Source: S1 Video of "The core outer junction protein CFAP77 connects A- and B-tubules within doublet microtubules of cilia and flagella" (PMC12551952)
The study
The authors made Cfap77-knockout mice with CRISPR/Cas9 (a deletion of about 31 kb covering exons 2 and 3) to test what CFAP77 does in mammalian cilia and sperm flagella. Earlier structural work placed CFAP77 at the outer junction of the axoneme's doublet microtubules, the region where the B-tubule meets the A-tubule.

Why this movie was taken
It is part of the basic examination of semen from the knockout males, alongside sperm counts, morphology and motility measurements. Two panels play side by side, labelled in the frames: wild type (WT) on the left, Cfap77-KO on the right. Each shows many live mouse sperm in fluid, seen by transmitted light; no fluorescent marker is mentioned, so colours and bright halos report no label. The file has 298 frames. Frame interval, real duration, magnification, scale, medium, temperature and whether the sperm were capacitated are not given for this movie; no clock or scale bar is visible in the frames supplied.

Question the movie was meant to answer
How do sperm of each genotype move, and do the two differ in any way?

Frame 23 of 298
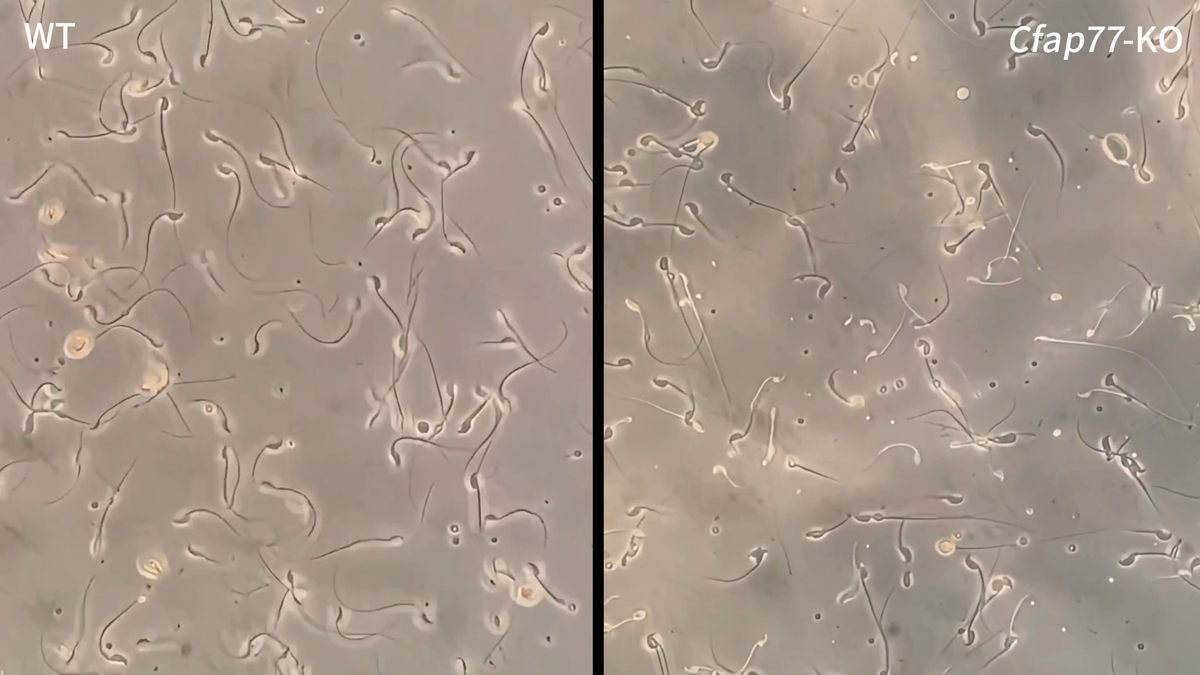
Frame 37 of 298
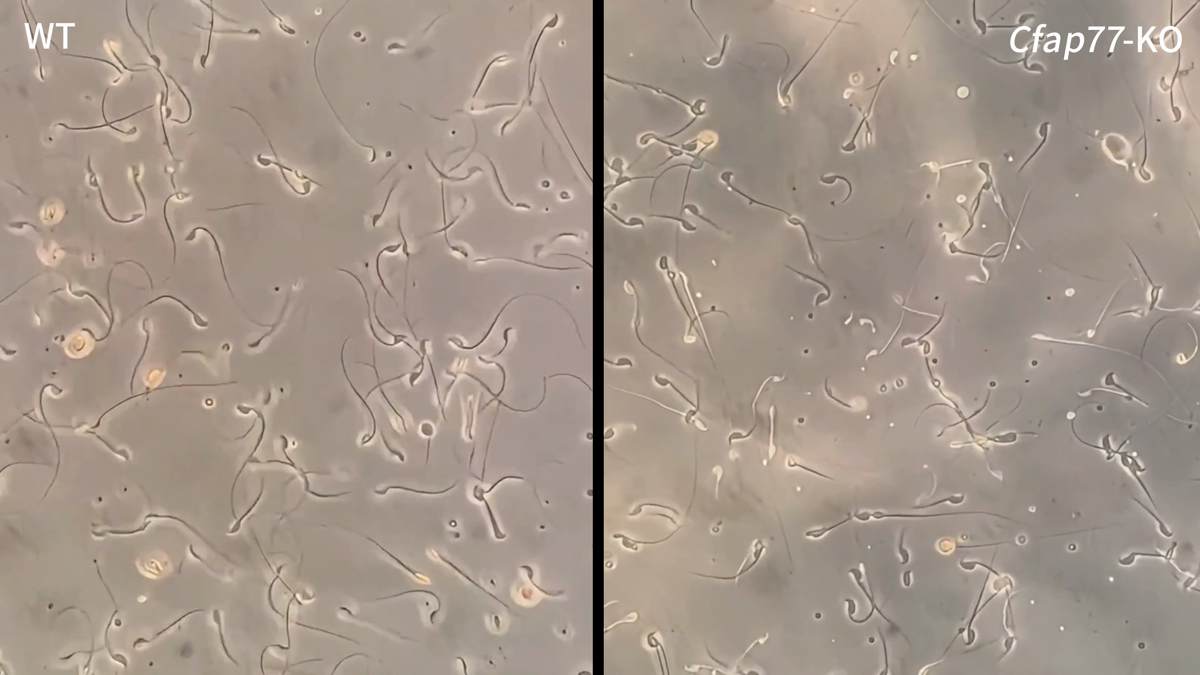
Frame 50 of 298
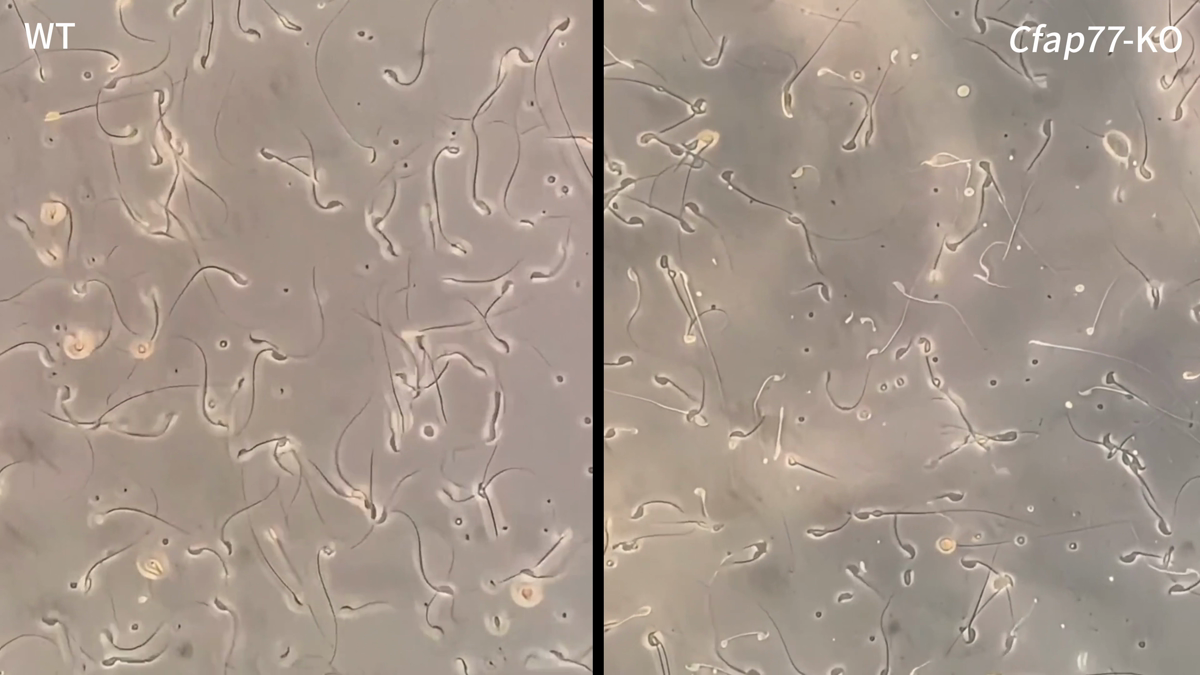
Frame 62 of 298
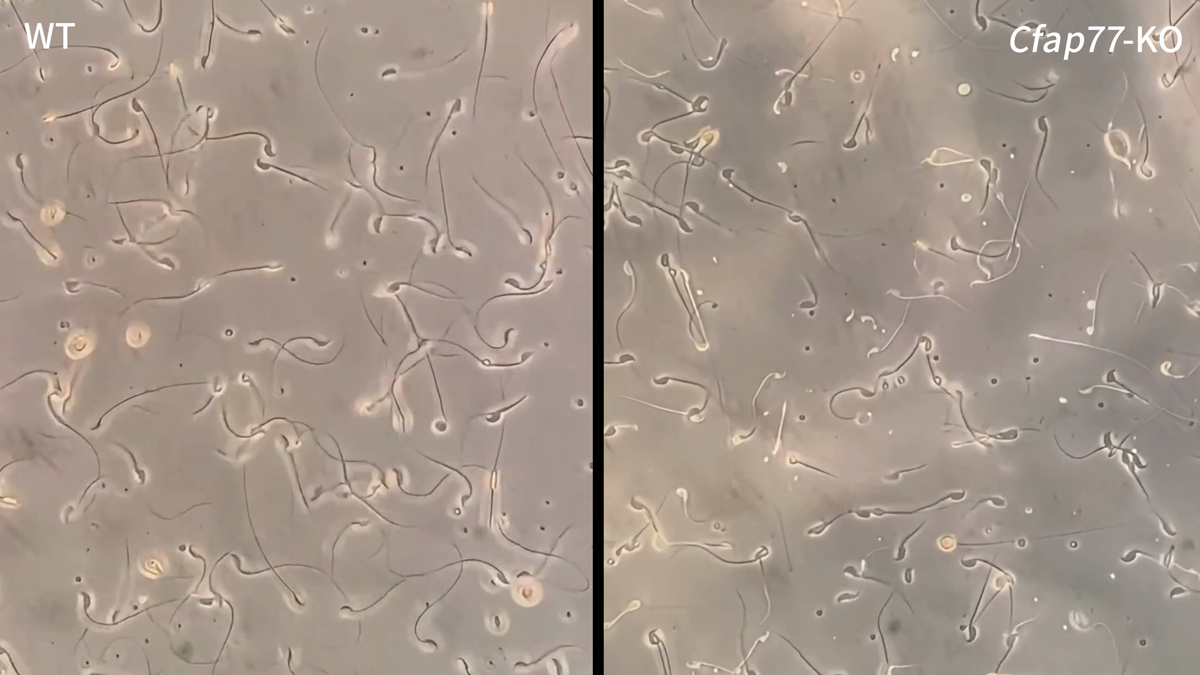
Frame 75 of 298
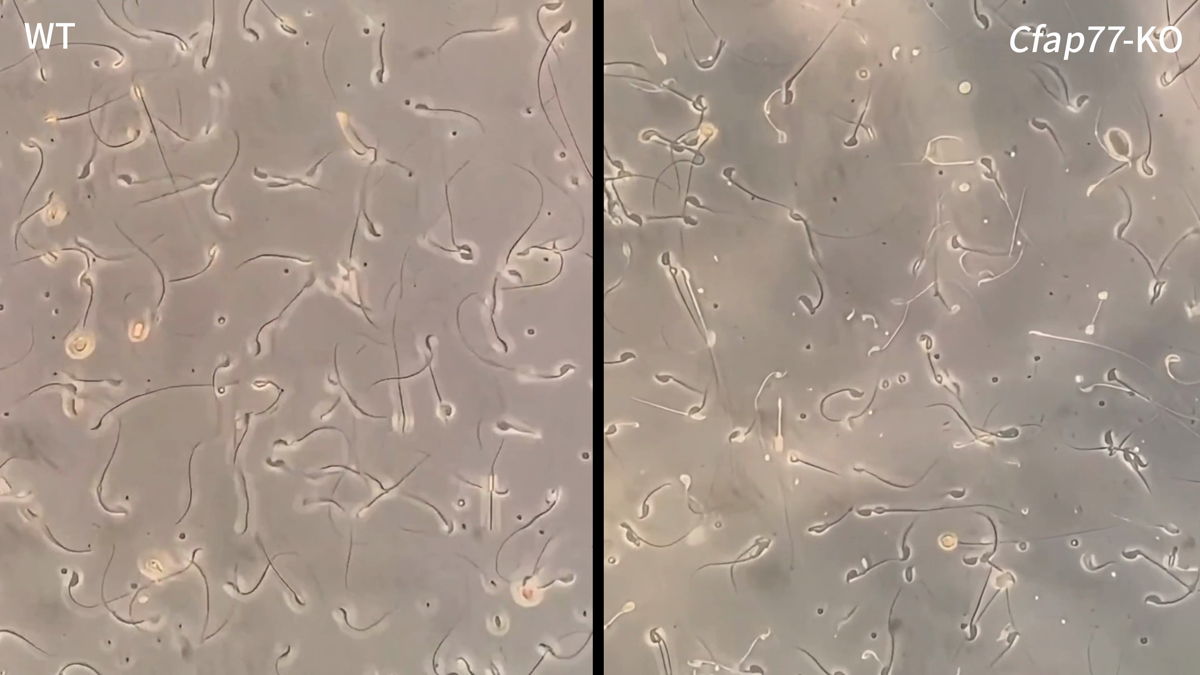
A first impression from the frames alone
Stationary wild-type sperm seem to accumulate and become foci that hold further sperm. Seen: the long-arched sperm is fixed early. A hooked sperm settles beside the far end of its tail by about frames 75-94. A third comes to rest on the hook's crest by about 128-136. By frames 272-298 several tails radiate from this one spot. Elsewhere in the quarter, a long straight cell and a folded cell are also held. Inference: held sperm may act as obstacles or sticky seeds, so attachment grows with time. This matters for the genotype comparison because a knockout field filmed later after loading, or swimming too weakly to break free, could look mostly stuck for reasons beyond its intrinsic beat. The notes describe these cells singly, not as a growing cluster.

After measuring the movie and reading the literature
Wild-type sperm stick; no clear build-up seen
In this one field, a number of normal mouse sperm stay stuck in place and one joins a stuck pair, but of four sperm seen to become stuck three came loose again, so a growing cluster is not shown.

The placement test that the seed idea needs is inconclusive, and matched loading times cannot be tested here: there is one wild-type field and no other movie.

The reader saw a knot of stationary wild-type sperm and asked whether held sperm collect others. After refining the drift correction, part of this stands. A long-arched sperm is fixed throughout. A hooked sperm settles by its tail tip from about frame 45, earlier than stated, and stays. The 'third' cell was no newcomer: it is tethered by its head and pivots at one site in 11 of 11 windows. So the hooked sperm joined two already held. The radiating tails near the end are mostly brief crossings; one extra cell over the last 20 frames or so is too late to judge.

Of four sperm seen to become held, three let go, and one cell held from the start also left. My by-eye census stays between 15 and 18. Strict automated counts go from 10 to 9, looser ones from 14 down to 10 and up to 17. Against a flat reading, the static share of dark pixels leans upward (P=0.07). The detector also misses held heads that are plain by eye, including the hook for most of its stay, and only 6 of 14 sites I called held throughout pass it in every window. Growth is thus not shown; a small rise is not excluded.

Two of the four new holds lie by eye on or beside a held cell's tail. Distances to static objects look ordinary, but the mask missed a visible tail, so this says little.

For the genotype comparison, the knockout begins with about 35% of its dark pixels static, wild type about 4%. Growth within this clip does not account for that. A different wait before filming could contribute; the passages I read give none. The knockout site count does rise (16 to 21, P=0.006) without a rise in static share; focus may be the reason, but that is untested.

The likely account is reversible tethering, described in mouse sperm with spinning, pairing and release (PMC4354980). Entangled inactive sperm have been suggested to obstruct others in the oviduct (PMC11584178). The source figure scores 'shake/silent' sperm in both genotypes, not attachment over time. Whether glass, debris or a neighbour holds each cell is not seen. This is an ordinary finding of low interest.

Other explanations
(1) Held sperm as sticky seeds or obstacles (about 10%). For: 2 of 4 new holds lie by eye on or beside a held cell's tail: the hook, and the cell at (240,496), where a tail line was visible beforehand. Against: only the hook stays, and the spot gained one durable member. The placement test is INCONCLUSIVE: with a ridge mask, 20, 43, 14 and 56 px to the nearest static object, and random points are as close or closer in 0.55, 0.95, 0.40 and 0.87 of cases. But the mask misses the faint tail seen at (240,496), so it fails on a case I can see, and n=4.
(2) Tail entanglement in a dense field (about 10%). For: crossings at 262-298. Against: several held cells are isolated and pivot at the head.
(3) Slow accumulation too small for this clip (about 5%). For: the P=0.07 lean. Against: flat strict count.
On genotype: KO starts with a static fraction near 0.35 and WT near 0.04, so growth within this clip does not explain the difference. Different waiting times before filming remain untested and could not be tested here. The KO site count rises from 16 to 21 (rho 0.77, P=0.006; stricter rho 0.57, P=0.07), while its static fraction does not. Detections per frame rise too, so focus or contrast may explain it, but I did not show that.

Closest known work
PMC4354980 (opened), nearest: mouse sperm tether reversibly by the head, spin, attach as duos or trios, and release; several behaviours coexist in one field. Same: pivoting held cells, arrivals, releases. Differs: defined medium, high-speed imaging, no knockout comparison. Left as new: nothing firm.
PMC4440731 (opened): ejaculated mouse sperm stick to glass by the head (74.8%, 40.9% after 2 h); epididymal 6.9%. Differs: sticking falls over time.
PMC11584178 (opened): entangled inactive sperm in the mouse oviduct appear to obstruct others; linked sperm were rare. Same: the obstacle idea. Differs: in the tract, not on a slide.
A search for stationary sperm as seeds returned nothing relevant; that search was narrow.

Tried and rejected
A loose head detector (130-197 detections per frame) was too noisy. A heavier script returned no output. The first placement test, using a mask that dropped faint tails, was repeated with a ridge filter; that mask still missed a visible tail, so neither settles placement. First drift correction under-corrected and was refined. My earlier statement that WT arrests were no closer to held cells than chance is withdrawn as a result and kept only as inconclusive.

